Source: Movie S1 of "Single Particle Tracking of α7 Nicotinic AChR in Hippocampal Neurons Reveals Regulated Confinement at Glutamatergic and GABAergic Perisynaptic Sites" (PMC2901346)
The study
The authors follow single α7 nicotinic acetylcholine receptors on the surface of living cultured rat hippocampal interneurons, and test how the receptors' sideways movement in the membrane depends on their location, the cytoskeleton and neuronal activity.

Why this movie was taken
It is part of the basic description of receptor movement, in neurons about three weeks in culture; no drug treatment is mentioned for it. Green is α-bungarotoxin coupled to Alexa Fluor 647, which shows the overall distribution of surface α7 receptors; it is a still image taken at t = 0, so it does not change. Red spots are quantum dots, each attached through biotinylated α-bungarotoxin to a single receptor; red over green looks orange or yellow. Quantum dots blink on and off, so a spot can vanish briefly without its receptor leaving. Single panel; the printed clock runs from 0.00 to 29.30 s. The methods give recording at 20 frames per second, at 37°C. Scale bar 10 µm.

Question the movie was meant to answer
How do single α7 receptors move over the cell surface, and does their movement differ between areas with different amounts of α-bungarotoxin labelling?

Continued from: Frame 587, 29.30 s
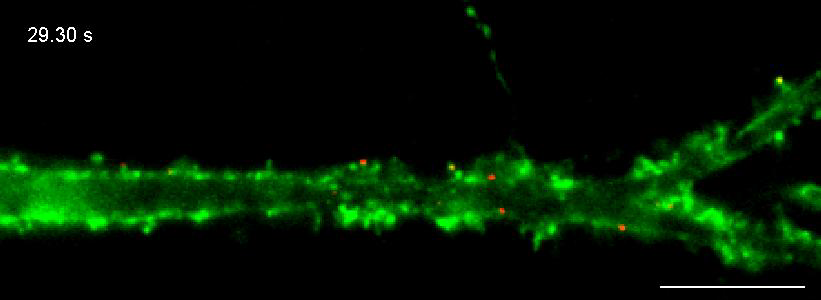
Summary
The interneuron dendrite holds most of its tagged α7 receptors locally while leaving some free to wander, so its uneven receptor map probably reflects a balance of diffusion, capture and escape. Toxin labelling, mapped only at 0.00 s, is rich in edge patches and around the fork and sparser over the shaft. At least six bright receptors, including the one at the upper branch's protrusion tip, keep within about 0.15 µm through all 29.30 s and reappear there after blinks. Others switch behaviour. One on sparse shaft was fixed until about 9.1 s, broke loose abruptly and wandered over micrometres for the rest of the movie, once passing back through its old spot without being held. One crossed a rich patch's margin in both directions before ending nearer the fork. One on the upper edge moved back and forth between places about 0.5 µm apart. Off the labelled dendrite, two receptors ran micrometres along two separate, nearly straight or gently curved lines, reversing often, with one burst of about 3.6 µm in 0.35 s near 21 s. This suggests diffusion along thin, unseen processes. One of those receptors first jittered beside the upper branch, then left it after about 7.5 s.

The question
Partly. Single α7 receptors show immobility, confinement within about a micrometre or less, wandering, and fast, reversing diffusion. Apparent diffusion coefficients are about 1 µm²/s along the off-dendrite lines (roughly 0.8 and 1.4), about 0.08-0.1 µm²/s for three wanderers on the dendrite, and 0.003 µm²/s or less for held receptors. The wanderers' values lie near the 0.07-0.19 µm²/s reported for α7 receptors on chick ciliary neurons (PMC4220116). The fastest receptors are indeed where toxin labelling is undetectable. On the dendrite itself, however, local labelling does not separate the groups: held receptors sit on sparse shaft as well as on rich edges, and wanderers cross rich membrane. Few receptors, identities broken by blinking, a fixed toxin map and the unknown membrane off the dendrite prevent a firm comparison. Many trajectories with diffusion coefficients sorted by local labelling would be needed.

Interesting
First, neighbouring receptors under 2 µm apart differ greatly in mobility, and one receptor changed from fixed to mobile at about 9.1 s with at least a fifty-fold rise in apparent diffusion. Restraint may depend on individual binding or submicrometre sites rather than bulk density. The switch is clear; the mechanism is a guess. Longer tracks with live scaffold markers, or after actin disruption, would test it.

Second, the freest receptors move along two narrow paths beyond visible labelling, one about 10 µm long from the upper branch's protrusion to the limit of view and used by two receptors at the start. They may lie on axons crossing the dendrite, or on filopodia, with few anchors. I am confident of the paths and unsure of the processes' identity, or whether the first joins the branch or only touches it. A membrane dye with axonal and dendritic markers, and tracking of a non-interacting membrane protein, would separate process identity from low anchoring.

Third, a thin, beaded process ending near the dendrite carries toxin-labelled puncta. It resembles an axon with varicosities, so α7 may be presynaptic there. The puncta are clear, but axonal identity is moderately likely at best. Axon and presynaptic staining, plus a toxin-specificity control, would test this.

